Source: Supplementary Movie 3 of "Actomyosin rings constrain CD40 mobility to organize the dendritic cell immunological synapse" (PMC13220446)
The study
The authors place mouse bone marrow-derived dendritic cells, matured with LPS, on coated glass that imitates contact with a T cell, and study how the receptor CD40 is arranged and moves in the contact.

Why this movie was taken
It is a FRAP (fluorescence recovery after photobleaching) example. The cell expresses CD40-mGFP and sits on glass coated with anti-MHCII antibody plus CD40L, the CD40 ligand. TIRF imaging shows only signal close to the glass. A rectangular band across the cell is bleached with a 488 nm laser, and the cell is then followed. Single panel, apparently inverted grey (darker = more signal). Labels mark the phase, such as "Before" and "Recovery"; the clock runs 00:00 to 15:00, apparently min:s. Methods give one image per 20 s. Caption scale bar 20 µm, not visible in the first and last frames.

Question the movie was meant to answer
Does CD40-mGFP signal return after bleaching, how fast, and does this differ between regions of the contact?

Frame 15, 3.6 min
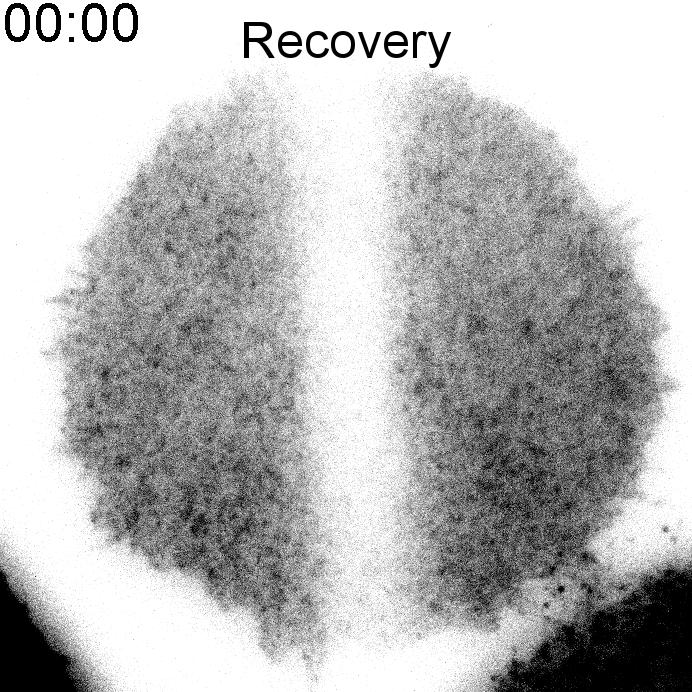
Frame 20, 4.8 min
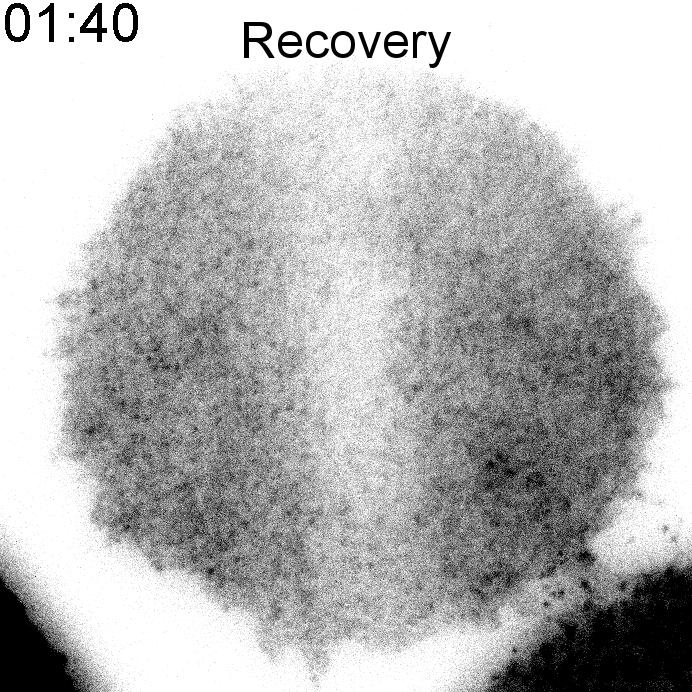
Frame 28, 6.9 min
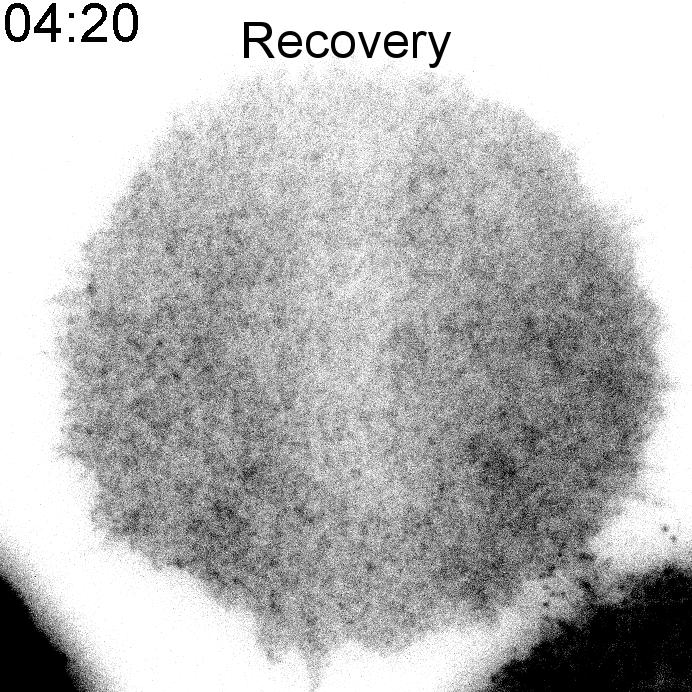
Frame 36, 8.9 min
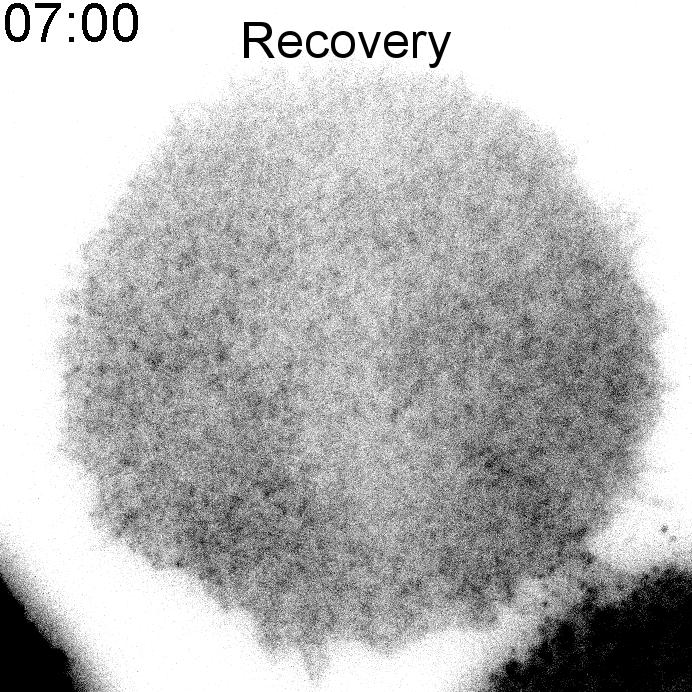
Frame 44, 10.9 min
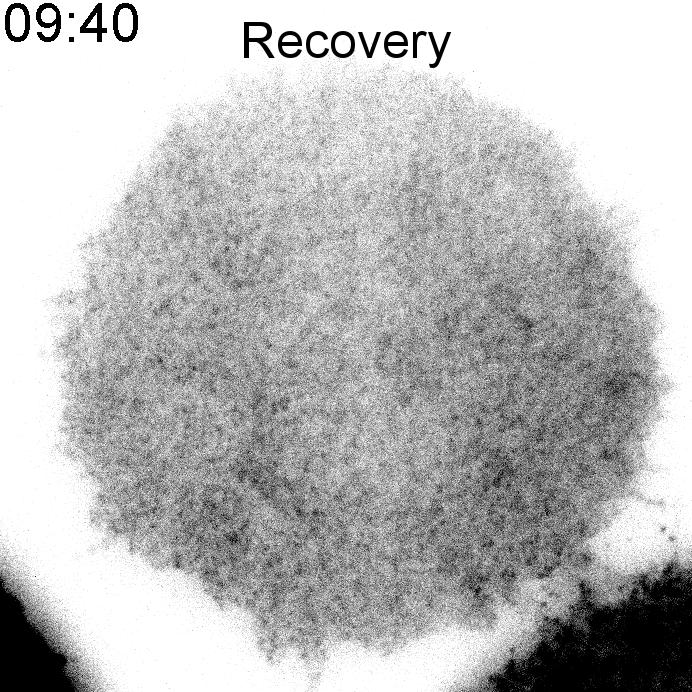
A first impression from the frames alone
The pale zone ends in a step lying outside the original bleach edge, as if a central compartment confines exchange. Seen: on this flank the bleach edge was sharp, but from about 3:00 to 6:20 the pale central zone reaches well beyond that edge, by more than half a band width, and then meets denser flank fairly abruptly. The step stays in nearly the same place across several images (clearest around 3:00, 3:40, 6:00 and 6:20) and blurs late. On the opposite flank the remaining step lies close to the original edge. Established: free diffusion from a straight edge gives a smooth profile centred on that edge, not a displaced step. Inference: bleached and unbleached CD40 may mix readily inside a central domain and cross its border more slowly, for example at an actin-rich ring or a change in adhesion. A small pale area already lay beside the patch in about this place before the bleach, so pre-existing low density may explain some of it.

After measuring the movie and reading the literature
Weak displaced step beside bleached CD40 stripe
In one cell, the pale zone beside a bleached stripe of CD40 reaches past the stripe on one side; a pale spot already there explains part of it, a weak step remains after correction, and this movie cannot show whether a hidden border causes it.

Tests that could decide this, a membrane dye, an actin label in the same cell, or shifted bleach bands, cannot be run: this is one cell and the only CD40L bleaching movie.

When a stripe of CD40 is bleached, free exchange should give a smooth edge near the laser cut. The first reader saw the pale zone overrun the cut on the left, end in a step, and proposed a border.

In raw images this is real but smaller and more local than described. At rows 290-350 the fitted edge moves 15-40 px outward, under half a band width, while most other levels hold. Part was there already: the fall from flank to shelf was 10-14% before bleaching, 21% in the bleach image and 26% at frames 23-34. So about half predates the bleach, and some of the rest may be stray bleaching.

After division by the pre-bleach image, single-edge fits sit near the cut, which first suggested that nothing was left. Closer tests disagree. The normalised fall across x=257 at rows 300-410 is 0.09 in the bleach image, 0.27 at frames 16-22 and still 0.17 at 35-44; left levels above and below drop to 0.03-0.07. The right flank is close late, 0.14, so the asymmetry is modest.

Models give the same mixed answer. A slow pool of about half explains more than any barrier alone in all 10 flank-levels. Adding an outer barrier helps a further 10-17% at the two left patch levels, at x=255-260, against -2 to 4% at the other eight. The gain survived 8 of 8 changes of reference or start frame, at 6-19%; Movie 4, without CD40L, gave -0.2 to 8.7% in 14 flank-levels. A gain this size matches a synthetic tight barrier, but a leaky one would go unseen. Two adjoining levels in one cell are not independent, the best position is near the fit limit, and a gradient of mobility would look alike.

The paper reports slower central recovery in ROI averages, 66% versus 80%, and attributes it to actomyosin rings; my centre value, 0.64 against 0.77-0.80, agrees. It plots no profile across the edge. Its alpha-actinin rings can be crescent-like, compatible with a one-sided border but not evidence for this cell.

I favour uneven starting density plus a slow pool, about 65%. A true border or slower zone stands at about 20%. The step is seen; its cause is untested.

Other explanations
1. Permeable border, or a zone of slower movement, some 35 px outside the cut at patch level. For and against: as above; 6 of 8 re-runs exceed the largest Movie 4 gain (8.7%), but x=255-260 is close to the fit limit (265), the two levels adjoin in one cell, and 1D fits cannot separate a thin border from a gradient of mobility. About 20%.
2. Stray bleaching of the shoulder during the held bleach. For: shoulder fall increases between frame 6 and frame 7 on both flanks. Against: the normalised fall on the left then triples, 0.09 to 0.27, after the bleach image. Contributor, about 10% as main cause.
3. Loss of close contact or local density change lowering TIRF signal. For: pale spot before bleaching, and shelf-to-flank ratio drifting from 1.00 to 0.91 in frames 1-6. Using frame 7 or late frames as flank reference did not remove the gain. No membrane dye movie; cannot be tested. About 5% as main cause.
4. Plain diffusion with uneven density only: predicted normalised edge 244-254 by 520 s at D=5-7 px2/s, observed 285. Rejected.
5. Drift: excluded for the relevant frames.

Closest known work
PMC13220446 (opened), nearest: same cell; reports slower central CD40 recovery and proposes an actomyosin corral. Left as new, if real: a border position outside the bleach edge, seen as a spatial step on one flank. PMC3418229 (opened, passages): permeable diffusion barriers for neuronal receptors by tracking and FRAP; same kind of claim, other cell and scale. PMC4446327 (opened, passages): FRAP normalisation to pre-bleach intensity and immobile fraction; the method issue, no displaced step in the passages read. PMC9142150 (abstract only, not opened): actomyosin arcs in the B-cell synapse.

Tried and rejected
My first conclusion, that normalisation removes the step, rested on single-edge fits and on models with either a barrier or an immobile fraction. The combined model and the local step test went against it. Synthetic controls: without an immobile pool, a barrier at x=250 was located for permeability 0.03 and 0.10; with half immobile, the gain was 15% at 0.03, 1.4% at 0.10, none at 0.30, so leaky borders are invisible to this test. Edge barriers were set aside because an immobile pool fits better in all 10 flank-levels of Movie 3; in Movie 4's left flank the two fit about equally. Not runnable: membrane dye, LifeAct in the same cell, other bleach positions, actin disruption with FRAP.

